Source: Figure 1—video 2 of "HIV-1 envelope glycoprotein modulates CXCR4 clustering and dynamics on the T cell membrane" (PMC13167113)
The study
The authors track single CXCR4 particles on living human T cells by TIRF microscopy, and compare cells exposed to the natural ligand CXCL12, to the HIV-1 envelope protein gp120, or to virus-like particles.

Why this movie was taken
It is the CXCL12 condition, in a set with an unstimulated cell (fibronectin only) and a gp120-treated cell. The cell is a Jurkat line (JKCD4+X4-) with endogenous CD4 but no endogenous CXCR4, transiently transfected with CXCR4-AcGFP and placed on a coverslip coated with fibronectin plus CXCL12. Green is CXCR4-AcGFP; a spot may hold one or several receptors. TIRF lights only about 90 nm next to the coverslip. The caption also says "treated with DMSO", which the paper does not explain. Single panel, 37 °C, acquired and displayed at 10.2 frames/s; many frames in the file are repeats and no clock is printed. Scale bar 3 µm.

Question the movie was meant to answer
How do CXCR4 particles move, and how bright are they, at the membrane of a cell exposed to CXCL12?

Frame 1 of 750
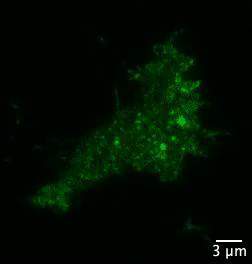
CXCR4 is a G-protein-coupled receptor that T cells use to sense the chemokine CXCL12. In T cells generally, ligand binding activates Gi, strengthens integrin adhesion and remodels cortical actin, and receptors can gather into nanoclusters before arrestin-dependent internalization. Here the ligand is on the coverslip, so receptors on the attached face can meet it directly while fibronectin engages integrins. All visible CXCR4 is the transfected AcGFP form, and the evanescent field picks out receptors in or just above the ventral membrane. The experiment asks how far those particles roam and, from their brightness, how many receptors travel together.

The cell is already spread and elongated, roughly 25 µm from a broad, jagged end with thin, filopodium-like spikes to a narrower opposite end. That fits an adherent, polarized T cell, though one frame cannot show whether it is migrating or which end leads. CXCR4 is distributed unevenly: many dim puncta lie over a diffuse haze of unresolved receptor, with a few much brighter patches in the broad part. The largest, about 1 µm across, is too big for a single small cluster; it could be many receptors packed together, a membrane fold or receptor-loaded vesicles near the surface. Without earlier frames, none of this can yet be credited to CXCL12.

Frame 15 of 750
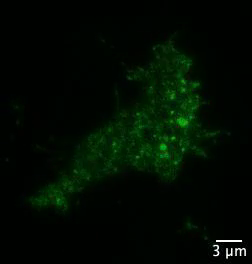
CXCR4 is already showing two kinds of behaviour in what is at most about a second and a half of real time. The brightest accumulations in the broad part of the cell hold station: the largest and its two brighter neighbours shift by no more than about 0.2 µm, so whatever holds these receptors is confined, by cortical actin, by bound ligand on the coverslip or inside docked vesicles. The dim puncta between them rearrange so quickly that few can be matched, as expected for single receptors or small groups diffusing in the membrane, though flicker near the noise level contributes.

One bright patch, in the middle of the cell near its upper side, fades unevenly, with brief rebounds, to roughly half its excess over the surroundings while the others persist. Bleaching alone should have dimmed them together, so its receptors probably began to disperse or leave the evanescent field, perhaps by internalization, which this cannot prove. The outline barely moves, so the cell is not measurably migrating yet.

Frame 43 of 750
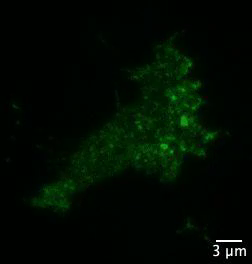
CXCR4 stays split between confined accumulations and a mobile pool through this stretch of at most about 2.7 s. The largest patch remains within roughly 0.3 µm of its starting place but keeps changing shape, from rounded to broad to upright, and the next brightest also holds station while dimming late. A rigid aggregate would not reshape like this, so the large patch is more likely a flexible membrane fold or a group of vesicles or clusters jostling within a confined area.

At the broad end, one spike-like protrusion brightens and thickens steadily from early in the interval, without its tip advancing, and receptor signal begins to fill the gap between it and the next spike, rising from about a fifth to half of the cell-body level. Membrane between the spikes has probably spread or settled onto the glass, which would turn two thin contacts into one broader one; receptor moving in from the cell body alone would not explain signal where none was. The rest of the outline holds, so this is local spreading and not migration. The dim puncta look less distinct in the middle of the cell, but compression smooths them, so this is not evidence of receptor loss.

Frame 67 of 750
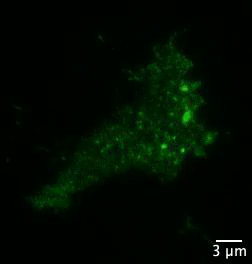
CXCR4's largest accumulation is creeping as a unit rather than simply jostling in place. Over at most 2.4 s it shifts steadily by about 0.5 µm within the broad end and becomes a tilted oval, while the next brightest patch, about 4 µm away, stays within about 0.1 µm. Stage drift would have moved both, so the large structure itself is moving, probably a fold or vesicle group carried by cortical actin. The second patch's earlier dimming also reverses, so it did not mark receptor loss.

A smaller patch near the broad margin ends more compact and brighter after spreading midway, and a nearby spot fades, returns and fades again. Receptors moving within the membrane, or membrane or vesicles bobbing in the shallow TIRF field, could do this; lasting cluster growth is not shown. The gap beside the thickened spike finishes filling, reaching cell-body brightness by about three-quarters of the interval, so the two former spikes now belong to one blunt marginal lobe. Its tip does not advance, which means the cell gains contact by closing in the space between spikes; the rest of the footprint holds and the cell is not migrating.

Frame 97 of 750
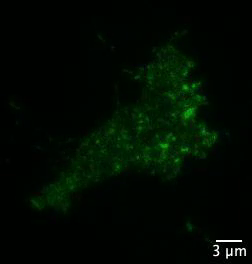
CXCR4's largest accumulation keeps creeping, another 0.5 µm or so in at most 2.9 s, mostly in the middle of the interval, while the second brightest patch stays within about 0.1 µm despite changing shape. The large patch travels along the broad margin and slightly outward, so simple inward actin flow does not explain it. Local membrane or cortical movement, or a shifting vesicle group, is more likely. It ends broader and less intense, so it shows no sign of compacting into a tighter cluster.

The smaller marginal patch loses its earlier compactness and spreads sideways, and the bright core in the marginal lobe breaks into scattered puncta. Those compact brightenings were therefore reversible, favouring receptor redistribution or changing membrane contact over stable clustering. The lobe itself lasts: its total receptor signal stays above the cell-body level, so the new contact between the former spikes is retained. At the narrow end, the signal becomes notched near the tip, suggesting that part of the membrane lifted from the glass. The cell body does not translocate, and without the control cells none of this can be credited to CXCL12.

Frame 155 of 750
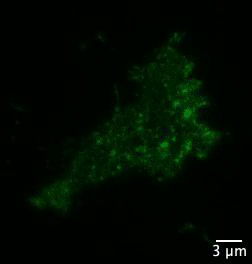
CXCR4's largest accumulation has stopped creeping: over at most 5.7 s it stays within about 0.2 µm of its place, elongating midway, then ending rounder and dimmer. Its earlier drift was therefore intermittent, more like a structure nudged by local cortical or membrane movement than one on a steady actin conveyor. The second brightest patch also holds position, but a separate spot appears about 1 µm away and the patch then enlarges toward it, before its new lobe dims. Receptor clusters or vesicles may have met, though membrane settling into the evanescent field would look the same.

Along the broad margin, receptor signal repeatedly gathers into compact spots and spreads again, so bright spots still do not report lasting clusters. One lobe there becomes pointed and advances by perhaps 0.5 µm, while nearby spikes blunt: local edge remodelling without translocation. The notch at the narrow end fills back in early, consistent with renewed membrane contact.

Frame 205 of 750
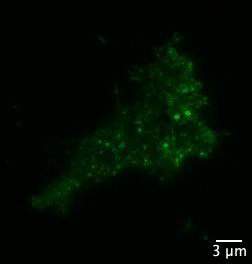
CXCR4's largest accumulation resolves into two bodies and comes apart over at most 4.9 s. It is first a broad patch, becomes two-lobed midway, then appears as two discrete rounded bodies, each roughly 0.6-0.8 µm across. In the last 1.7 s at most, one stays near the original place while the other moves inward, leaving them about 1.3 µm apart. Clean separation of compact, rounded bodies suggests receptor-loaded vesicles or endosomes near the ventral membrane, which weakens the earlier membrane-fold reading, although no steady dim centre shows a vesicle wall. Two neighbouring vesicles parting, or one compartment dividing, would look alike. The inward move could be motor-driven or simply a release from confinement; in T cells generally, CXCL12-bound CXCR4 is internalized (PMC11383527), but no uptake is seen here.

The second brightest patch holds position and shrinks to a compact spot. Sharper focus could contribute to this, but not to the separation. The pointed marginal lobe draws back by about 0.4 µm and blunts, so its advance was transient, and the cell still does not translocate.

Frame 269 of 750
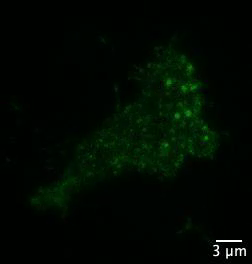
CXCR4's inner body keeps moving away from its partner and then comes partway back. The separation grows from about 1.3 to 1.6 µm in at most 0.8 s, holds for roughly a second, and returns to 1.3 µm, where it stays for the rest of this interval of at most 6.3 s; the outer body stays within about 0.1 µm. An out-and-back excursion of about 0.3 µm fits a vesicle that is tethered or held in an elastic cortical cage, or one pulled in both directions by motors, better than sustained transport inward. Both end dimmer, perhaps through bleaching or a slight retreat from the glass.

New accumulations appear late: one in the upper broad part and one in the marginal lobe, each within about a second, and both persist for at least 2 s. Neither has a clear track along the membrane, so receptor-bearing vesicles probably arrived from deeper in the cell, though local receptor gathering or membrane settling remains possible. Neither spreads out as expected if a vesicle had fused and released its receptor.

The second brightest patch holds position but ends fainter and more diffuse, so its compactness was reversible. The cell still does not translocate.

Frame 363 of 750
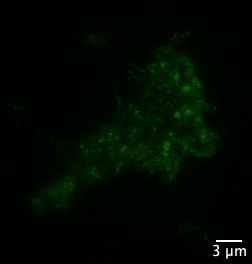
CXCR4's paired bodies now behave as two separately confined compartments: they stay 1.2-1.4 µm apart for up to 9.2 s, the inner within about 0.2 µm of its place and the outer, which is more diffuse, wandering up to about 0.4 µm and returning. By contrast, the recently arrived accumulation in the upper broad part travels about 1 µm toward the margin, mostly in the first half, and then nearly stops. An intact, mobile vesicle fits this better than receptors spreading in the plane of the membrane. Motor transport or release from a cortical cage could move it; inward actin flow would carry it the other way.

The marginal-lobe accumulation spreads and recompacts, then ends diffuse. Its receptor may have dispersed or moved deeper, so its earlier persistence did not mark stable clustering. The second brightest patch also alternates between compact and elongated without leaving its place.

Outside the footprint, receptor-bearing material repeatedly appears and vanishes, probably membrane touching the glass intermittently. At the broad end, the tip of a thin process about 1 µm beyond the marginal lobe likewise comes and goes at one fixed place, so renewed contact fits better than extension. The cell body does not translocate.

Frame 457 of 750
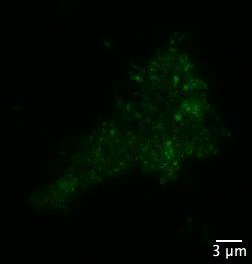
CXCR4's two paired compartments now change independently. The inner one fades within about 3 s, is almost lost, then recovers partly and fully by the end, always within about 0.3 µm of its old place. Bleaching cannot explain recovery, so a vesicle probably moves toward and away from the glass, although receptor refilling is possible. The outer one stays compact and bright until late, then breaks into several spots and ends as a diffuse patch 2-3 µm across whose brightest part lies about 0.5 µm from its former place. Vesicle fusion could spread receptor like this, but a similar haze came and went early on, so membrane settling onto the glass is as likely, and it is no longer certain that the same body is being followed.

The accumulation that had travelled toward the margin has stopped running and only drifts by 0.3-0.4 µm over up to 9.2 s, while its older neighbour on the margin side holds within about 0.1 µm, so that run ended in renewed confinement. The second brightest patch briefly resolves into a short chain of puncta, favouring several nearby clusters or vesicles over one aggregate.

A spot at the concave upper edge appears only at the end, as does faint signal just beyond the broad margin, so their persistence is unknown. The cell still does not translocate.

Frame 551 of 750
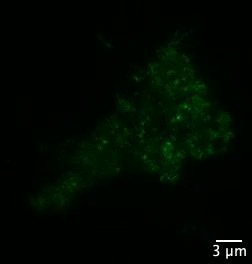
The cell lays new membrane onto the glass beside its broad end. Over at most 9.2 s, a CXCR4-bearing lobe comes into view about 2 µm beyond the earlier margin. Its outer part appears first, as isolated spots and then a curved strip around a dark gap, and the gap behind fills only at the end. An edge advancing steadily from the cell body should fill the other way round, so an overhanging lamella or ruffle probably settled onto the fibronectin- and CXCL12-coated surface, although actin-driven extension above the evanescent field may have brought it there. The narrow end stays put, so this is local spreading, not translocation.

The diffuse signal around the outer compartment becomes compact again within about 1.6 s, which weakens the fusion reading, but the re-formed body lies about 0.5 µm from the old site, shifts another 0.3 µm along the margin and comes partly back. Its inner neighbour stays within about 0.1 µm, so the pair sits 1.5-1.8 µm apart. The two accumulations in the upper broad part hold position and dim by roughly half in the last second or so, as fine detail softens across the cell; focus or a slight retreat from the glass could explain that. The spot at the concave edge is soon lost and a faint one is there at the end, so it did not persist steadily.

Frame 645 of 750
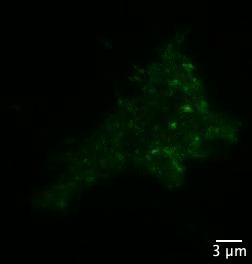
The inner of the paired CXCR4 compartments breaks out of its confinement. For roughly the first two-thirds of this interval, of at most 9.2 s, it stays 1.5-1.7 µm from its partner; it then steps about 0.8 µm farther inward within about 1.6 s at most and nearly stops. The outer one holds position, so this is not drift, and the pair ends about 2.5 µm apart. A second hop fits a vesicle intermittently released from a cortical cage or pulled by a motor, which the track alone cannot separate.

The two accumulations in the upper broad part regain brightness within about 2 s and persist until late, so their receptor had not dispersed. The second brightest patch loosens from a bright oval into a dimmer chain of puncta, again pointing to several clusters or vesicles, and a new spot appears about 1 µm beside it two-thirds of the way through and stays.

The edge remodels in two places. The newly attached lobe reaches about 1 µm farther out but narrows to a point late on, as signal behind its lower edge disappears, so part of that contact was temporary. The lower marginal lobe starts to spread, its edge advancing by about 0.7 µm. The narrow end stays put.

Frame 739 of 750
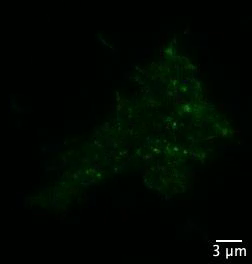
CXCR4's inner compartment is confined again after its hop: it and its outer partner both stay within about 0.2 µm of their places for up to 9.2 s. Both blur and sharpen again together twice, along with much of the cell, so focus or compression is the likely cause. Some earlier spread-and-recompact episodes may share it.

A separate bright spot near the broad margin instead shifts by about 1.5 µm in at most 4.7 s, then is lost within 1.6 s. One vesicle moving and then leaving the evanescent field fits, but the spot blurs midway, so it could be two.

The main change is at the edge: the lower marginal lobe spreads from about 12 to 20 µm² of contact, advancing outward by about 1 µm and widening by about 1.5 µm toward the narrow end. The tip of the newly attached lobe draws back by about 1 µm, mostly in the second half. One part of the edge thus gains contact as another loses it, without translocation. The spreading lobe carries a smooth, low receptor signal, while distinct puncta stay lined up across its base. A thin lamella advancing from a thicker body, with clusters or docked vesicles left behind at the boundary, would look like this; CXCL12's effect still needs the control cells.

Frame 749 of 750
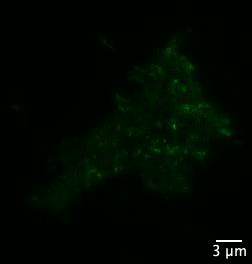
CXCR4 keeps its confined compartments to the end, but the outer of the pair loses definition. In at most 1 s, its compact signal gives way, mostly in the last half second, to a dimmer band 2-3 µm long reaching toward the margin. The inner compartment remains in place and distinct, though drawn out, so focus alone cannot explain the outer one's spread. Receptor may have spread after vesicle fusion, or neighbouring membrane may have settled onto the glass; similar haze reversed before, and the movie stops too soon to tell.

The row of puncta at the lower lobe's base flickers in individual brightness but keeps its pattern, and the lobe beyond it stays smooth and spread. Whatever holds these clusters or vesicles at the boundary is therefore still in place. The two upper accumulations hold position, and the narrow end has never moved.

Overall, this cell shows a flickering mobile pool alongside large, intermittently confined structures, probably vesicles, while its broad end spreads without the cell translocating. Brightness changes here often reflect depth or focus, so receptor number and CXCL12's effect need single-particle tracking and the control cells.

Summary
CXCR4 senses CXCL12 through Gi. In T cells generally, this promotes adhesion, actin remodelling and receptor clustering or internalization. Here CXCR4-AcGFP reports receptor at or just above the attached membrane. The repeats follow a two-in-three pattern, and closely related studies recorded 500 frames at 10 Hz (PMC11383527), so the movie probably lasts about 49 s; times below use that, and the notes' times are upper limits. In that related study DMSO was the drug vehicle and cells sat on CXCL12 for 20 min before imaging, which may apply here.

At the start, dim, rapidly rearranging puncta surrounded a few bright accumulations in a spread, polarized cell. The largest accumulation crept about 1 µm between about 3 and 6 s, paused, then came apart at about 13 s into two rounded bodies, probably vesicles or endosomes. They reached 1.6 µm apart, returned to 1.3 µm, and stayed near there until the outer one blurred and re-formed about 0.5 µm away (about 28-31 s). The inner one hopped about 0.8 µm inward at about 40-41 s, then became confined again. Another accumulation travelled about 1 µm toward the margin between about 18 and 21 s.

Meanwhile the broad end spread: a gap between two spikes filled early, a contact about 2 µm beyond the margin formed at 30-36 s and partly withdrew, and a lower lobe more than doubled its area from about 36 s to the end. Contact area grew by roughly a third overall, yet the narrow end stayed put and the cell never translocated. Receptor signal dimmed overall, probably largely through bleaching; the unstimulated cell dimmed similarly.

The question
The movie answers this partly. CXCR4 is mixed in motion: a dim pool rearranges too fast to match by eye (frames 1–15), while brighter structures are confined within about 0.2-0.4 µm for seconds (frames 269–363, 645–739), broken by occasional moves of 0.3–1.5 µm (frames 43–97, 195–231, 269–321, 616–632, 645–693). Brightness ranges from faint puncta to accumulations about 1 µm across, too large to be single small clusters.

It does not give diffusion coefficients or receptors per particle. Bleaching, depth in the evanescent field, focus and compression all alter brightness, and repeated frames blur timing. In the companion movies the unstimulated and gp120-treated cells show weaker large accumulations relative to their own membrane signal, but these are single cells with different brightness, and the unstimulated cell also remodels its edge, so CXCL12's effect cannot be judged from them. In related work, tracking over many cells found more nanoclusters and immobile particles on CXCL12 (PMC11383527).

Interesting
1. Rounded CXCR4 compartments separate, spring back, pause and hop (frames 195–231, 616–632). They may be endosomes caged by cortical actin and intermittently released or pulled by motors. I am moderately confident they are vesicular, though no steady hollow centre is resolved, and unsure of the mechanism or any link to CXCL12. Rab5/Rab11 markers, labelled surface CXCR4, and actin or microtubule inhibitors would test this.

2. New contact at the broad end appears first as outer spots and a curved strip, and the gap fills later (frames 457–551). An overhanging ruffle may touch down before the membrane behind it. Confidence is moderate. A membrane dye imaged by TIRF plus interference reflection or lattice light-sheet microscopy would separate touchdown from extension.

3. The late lower lobe spreads with a smooth receptor signal while distinct puncta stay in a row across its base (frames 645–749). Clusters or vesicles may be kept out of a thin lamella by its actin, or lie where the cell body begins. Confidence in the pattern is good, in the cause low. Imaging actin, a membrane dye and endosome markers together would decide.

